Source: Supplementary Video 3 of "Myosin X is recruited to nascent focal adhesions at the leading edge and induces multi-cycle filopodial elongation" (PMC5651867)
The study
The authors use multi-colour total internal reflection fluorescence microscopy (TIRFM), which images the part of the cell close to the glass, to follow myosin X together with actin or actin-regulating and adhesion proteins while filopodia form in cultured COS7 cells (African green monkey kidney). Myosin X is a motor protein whose overexpression increases filopodia.

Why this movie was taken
It is one of a set pairing myosin X with a different partner protein. Here a living COS7 cell on collagen-coated glass expresses EGFP-tagged myosin X and tomato-tagged vinculin, a focal adhesion protein. It is a two-colour overlay (green and red) of a small cropped region. The supplement does not state which display colour is which protein; the fluorophores suggest green for myosin X and red for vinculin, but the display may be reversed. The two channels were excited alternately at room temperature, with a stated interval of 1.5 s. The printed clock runs from 0 to 70 s over 48 frames. No scale is given for the crop.

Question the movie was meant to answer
Where and when do myosin X and vinculin appear, and how does each behave, while filopodia form?

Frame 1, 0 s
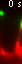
This is the edge of a COS7 cell on collagen, where filopodia, thin protrusions built on parallel actin bundles, extend beyond the cell margin. In other work, myosin X walks toward the barbed ends of these bundles and collects at filopodial tips, and its FERM domain can bind integrins. Vinculin links integrin-bound talin to actin and strengthens adhesions as they come under load. Following both proteins tests whether adhesion assembly precedes, accompanies or follows myosin X when a filopodium forms.

At the start, the cell already appears to have two filopodia flanking a bare stretch of margin. Each carries a compact myosin X cluster well ahead of the cell body; I assign the signals from the fluorophores, and this tip-like position supports that choice. Vinculin is concentrated at the margin behind each cluster, most strongly in a large wedge that tapers into the shaft of one filopodium, probably a focal adhesion at its root. This filopodium also has a second, weaker vinculin focus overlapping the cellward part of its myosin X cluster, brighter than the shaft between, so it may hold an adhesion near its tip as well. The other filopodium has an equally bright myosin X cluster without such a focus, which argues against bleed-through. A weaker vinculin patch lies at its root, and its shaft is barely detectable. Between them the margin curves inward with only diffuse vinculin and no distinct myosin X cluster, so no new filopodium is evident there yet. One frame cannot show whether the existing ones are growing, stable or retracting.

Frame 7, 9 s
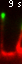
The cell is building up vinculin along the bare margin between the two filopodia, with no distinct myosin X cluster there yet. The patch at the root of the weaker filopodium spreads sideways by 3 s, and by 7–9 s a second concentration lies mid-margin, making an almost continuous band. The margin barely advances, so this is probably local recruitment to young adhesions along the curved edge, although thicker cytoplasm or closer contact with the glass could also brighten vinculin in TIRFM.

The flanking filopodia are mobile, and both visible myosin X clusters drift toward the cell. One stays compact as it shifts sideways while faint vinculin becomes visible along its shaft; this fits a sweeping filopodium with slight retraction or bending, and myosin X remaining at its tip. In the other, vinculin's blunt wedge narrows and extends farther along the shaft, suggesting remodelling of the root adhesion, while the separate vinculin focus at its tip persists to about 4 s and is lost from view by 9 s. Its myosin X fades over the same time, but the tip lies at the crop edge, so neither loss can be read as disassembly.

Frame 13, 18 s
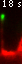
The cell keeps strengthening the vinculin band along the bare margin, still without a distinct myosin X cluster there. Two patches, one at the root of the weaker filopodium and one mid-margin, stand out through about 15 s, then thicken and merge into a nearly continuous band by 18 s. Because the edge hardly advances, this probably reflects growth of neighbouring adhesions rather than protrusion. A very faint, diffuse signal in the myosin X channel rises along the band by 16–18 s, but it is about as strong as over the vinculin-rich root of the swept filopodium, so it cannot yet be separated from bleed-through. Adhesion protein is therefore accumulating ahead of any clear myosin X here, although whether this site will make a filopodium is unknown.

The weaker filopodium shortens slowly, its myosin X cluster drifting slightly toward the cell while remaining compact. Myosin X thus stays at the tip during slight retraction, or during bending. Faint signal behind the tip fluctuates too much to establish transport along the shaft.

The other filopodium shifts sideways, carrying its vinculin-rich root partly out of the crop. This sweep can explain the disappearance of its remaining myosin X signal without disassembly.

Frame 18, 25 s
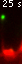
Myosin X now begins to collect on the formerly bare margin, directly on the vinculin-rich adhesion band. A faint, diffuse signal lies along the band at 19 s, a distinct patch first becomes clear at 21 s, and by 22–24 s it is a sharper focus on the band's outer edge. The focus then slides along the edge toward the swept filopodium and by 25 s caps a small bulge there. Equally bright vinculin beside it lacks this signal, so bleed-through is unlikely. Here visible vinculin enrichment preceded a distinct myosin X focus by about 12–14 s, although a weaker pool could have been missed. Probably actin filaments are converging into a bundle whose barbed ends gather the motor, and the sideways slide would fit such a bundle drifting or gathering along the margin; actin is not labelled, and no shaft has emerged, so this is only a candidate filopodium initiation site.

Meanwhile the vinculin band becomes shorter along the edge and thicker, consistent with adhesions consolidating around this site.

The weaker filopodium nearly stalls, its myosin X remaining in a compact, rounder tip cluster as shaft vinculin dims. The other filopodium's root keeps sweeping out of the crop.

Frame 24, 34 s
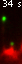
The candidate site becomes a nascent filopodium, confirming the earlier suspicion. Myosin X stays on the outer edge of the adhesion until about 28 s, then moves steadily outward, clearing the dense vinculin by 31–33 s and forming a compact cluster ahead of it by 34 s. Probably actin polymerises at the barbed ends of a new bundle and pushes the membrane out while myosin X stays at the advancing tip; without an actin label, motor walking along the bundle cannot be separated from this. The cluster also looks brighter from 31 to 34 s, suggesting further recruitment, though leaving the vinculin overlap makes it easier to see.

Vinculin does not travel with the tip. Its blocky band becomes a wedge pointing at the myosin X cluster, so the pre-existing adhesion is now the filopodium's root, perhaps reshaped by tension along the bundle.

The older, weaker filopodium resumes a slight drift cellward and sideways, its tip cluster intact.

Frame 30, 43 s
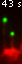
The new filopodium is now elongating at a nearly constant rate, its myosin X cluster moving outward in similar steps at every time point and leaving the adhesion well behind. Such steady growth probably reflects continuous actin polymerisation at the barbed ends, with myosin X held at the advancing tip. The cluster more than doubles in brightness between 34 and 36 s, when already clear of dense vinculin, and brightens again by 37 s. This fits further myosin X recruitment, but the tip dipping closer to the glass would also brighten it in TIRFM, and this movie cannot separate the two. The cluster then stays compact as growth continues, with a modest dip at 43 s.

Vinculin remains concentrated at the root. The wedge draws out into a narrow, faint shaft from about 37 s, and its base flattens. At 39 s a small vinculin spot appears at the cellward edge of the myosin X cluster, but it is gone by 40 s although the tip has moved only one step. It is too brief to call an adhesion; a passing contact with the glass or a fluctuation would explain it. The shaft signal could be freely diffusing vinculin or sparse molecules near the actin bundle, and no lasting focus forms along it or at the tip.

The older filopodium's tip drifts slightly cellward and toward its new neighbour, retaining its myosin X.

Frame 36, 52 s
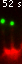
The new filopodium keeps elongating at an almost unchanged rate, its tip nearly drawing level with that of the older one. Its myosin X cluster fades progressively from 46 to 49 s, to less than half its brightness, and is bright again at 51 s, yet its advance continues without a pause. Recovery of the motor cluster within 1.5 s is fast for reassembly; more probably the free tip lifts gradually out of the thin TIRFM illumination and dips back, although motor exchange is not measured. Brightness at this tip is therefore an uncertain guide to how much myosin X it holds.

Vinculin stays at the root, with only faint signal along the shaft and no focus under the tip, so visible vinculin-rich adhesions do not accompany this growth. The root adhesion now resolves into two lobes, one beneath the new shaft and one toward the older filopodium, perhaps as separate actin bundles pull on it.

The older filopodium continues its slow cellward drift but now swings away from its neighbour, myosin X still compact at its tip.

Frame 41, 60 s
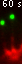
The new filopodium keeps growing and overtakes its older neighbour by 55 s, but its tip advances in roughly half-sized steps after 57 s. This may be the first sign of slowing actin assembly, or of assembly being offset by rearward flow; tilting of the shaft could also shorten the apparent steps. Myosin X dims sharply at 54 s and recovers by 55 s while the tip keeps moving, a second brief fade that again favours the tip lifting away from the glass over motor loss. The cluster is larger and brighter by 60 s, so slower growth is not accompanied by visible loss of myosin X.

Vinculin still does not follow the tip. The root adhesion weakens after 57 s and a cleft deepens between its two lobes, suggesting partial disassembly or remodelling. Shaft vinculin becomes clearer around 57 s, then fades unevenly, without forming a stable adhesion.

The older filopodium continues its slow retraction or bending, myosin X still at its tip. A small vinculin patch brightens low on its shaft at 57–58 s and fades by 60 s, perhaps a short-lived shaft adhesion.

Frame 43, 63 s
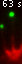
The older filopodium abruptly pulls back while its newer neighbour keeps growing, so the two behave independently although their roots adjoin. By 61 s the older tip has jumped cellward in a single step, several times larger than any in its earlier drift; by 63 s it has slowed sharply but is still moving cellward. Polymerisation loss or rearward actin flow alone would probably not shorten it so suddenly; release of a weak contact at the tip or along the shaft, or buckling and swinging of the shaft, fits better. Its myosin X stays at the tip but dims by 63 s, perhaps from motor loss or lifting from the glass, with some clipping at the crop edge.

The new filopodium advances by an uneven pair of steps, the second smaller, so growth persists but is not clearly slowing steadily. Its myosin X remains bright and compact.

Root vinculin dims by 63 s: the lobe toward the older filopodium narrows, and the one beneath the new shaft loses its peak and spreads. This suggests continued adhesion remodelling, although one dimmer frame could be a fluctuation. Vinculin still forms no focus at either tip.

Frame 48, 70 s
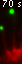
The new filopodium nearly stops elongating at the end of the movie: its tip keeps advancing until 67 s, including one larger step, then barely moves through 70 s. Actin assembly at the tip has probably slowed to roughly match rearward flow, although two short steps cannot distinguish a pause from lasting arrest. Myosin X remains bright and compact there, so its presence does not by itself ensure continued growth.

The older filopodium returns to slow cellward drift. Its myosin X brightens again by 66 s, so the dimming at 63 s was probably tip lifting rather than motor loss; it is weaker again at 69–70 s, when the crop edge cuts the cluster.

The root adhesion keeps losing vinculin. Its lobe toward the older filopodium fades most and the one beneath the new shaft less, while the stretch nearest the swept filopodium and the cytoplasm behind change little. Such uneven loss points to local disassembly or remodelling rather than photobleaching, which should dim the whole cell edge, although part of the adhesion lifting from the glass could look similar. The new tip gains no lasting vinculin focus, and the older tip shows only faint vinculin just behind its myosin X. At this site, then, vinculin enrichment came first, myosin X gathered at its outer edge, and only myosin X travelled outward with the tip.

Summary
Filopodia form where actin filaments are gathered into a parallel bundle that pushes out the membrane; in other work, myosin X walks to the barbed ends at the tip, while vinculin reinforces loaded adhesions. At 0 s this COS7 cell has two filopodia with myosin X at their tips and vinculin at their roots, flanking a bare margin; one also has a weaker vinculin focus near its tip. Vinculin accumulates along the margin by 7–9 s and forms a nearly continuous band by 18 s. A myosin X focus becomes distinct on the band's outer edge at 21–22 s, slides along the edge, moves outward after about 28 s and clears the dense vinculin by 31–33 s. The new filopodium then elongates, nearly steadily until 57 s and unevenly until 67 s, before almost stopping by 70 s. Myosin X stays at its tip; vinculin stays mainly at the root, which splits into lobes and loses vinculin after 57 s. One older filopodium drifts cellward, with a jump at 61 s, while keeping its myosin X; the other sweeps out of view. Actin is unlabelled, so polymerisation is inferred.

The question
The movie answers this partly: clearly for place and movement, less firmly for timing. At the one site where a filopodium forms, vinculin enrichment (from 7–9 s) precedes a distinct myosin X focus (21–22 s) by about 12–14 s; fainter signal at 16–19 s may be an earlier myosin X pool or bleed-through. Myosin X gathers on the adhesion's outer edge, then travels with the tip (31–67 s). Vinculin remains at the root, with faint shaft signal and only a single-frame spot at the new tip (39 s). This fits a filopodium initiating at an existing adhesion, but one event cannot show that the adhesion is required, and another study of myosin X-induced filopodia did not see myosin X in nascent adhesions before elongation (PMC6345628). Vinculin is not excluded from filopodia in general: the swept filopodium has a focus near its tip at 0–4 s, and other work finds vinculin in most myosin X-induced filopodia (PMC6345628), with enrichment reported in shafts rather than tips (PMC6689027). In the companion integrin-β1 movie, by contrast, integrin signal gathers at the site first and then also travels with the tip. Protein identity rests on the fluorophores, supported by the tip-like localisation.

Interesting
First, myosin X stays at the tip both when the new filopodium nearly stops and when the older one moves cellward. Tip retention may therefore be uncoupled from growth. I am fairly confident of the retention, less so that the older filopodium truly shortens rather than bends. Three-dimensional imaging with an actin marker, plus photobleaching of the tip cluster, would test shortening and motor exchange.

Second, myosin X fades over 46–49 s and again at 54 s, recovering within 1.5 s each time while the tip keeps advancing. The tip may be growing free of the substrate, lifting from and returning to the glass. My confidence is moderate; alternating TIRF with widefield illumination would separate height from motor loss.

Third, the root adhesion splits and weakens while neighbouring filopodia behave oppositely. Each bundle may load its own part of the adhesion. The loss is uneven, and vinculin in the cytoplasm behind changes little, so photobleaching is an unlikely main cause, but the link to load is speculative; a vinculin tension sensor with labelled actin would test it.

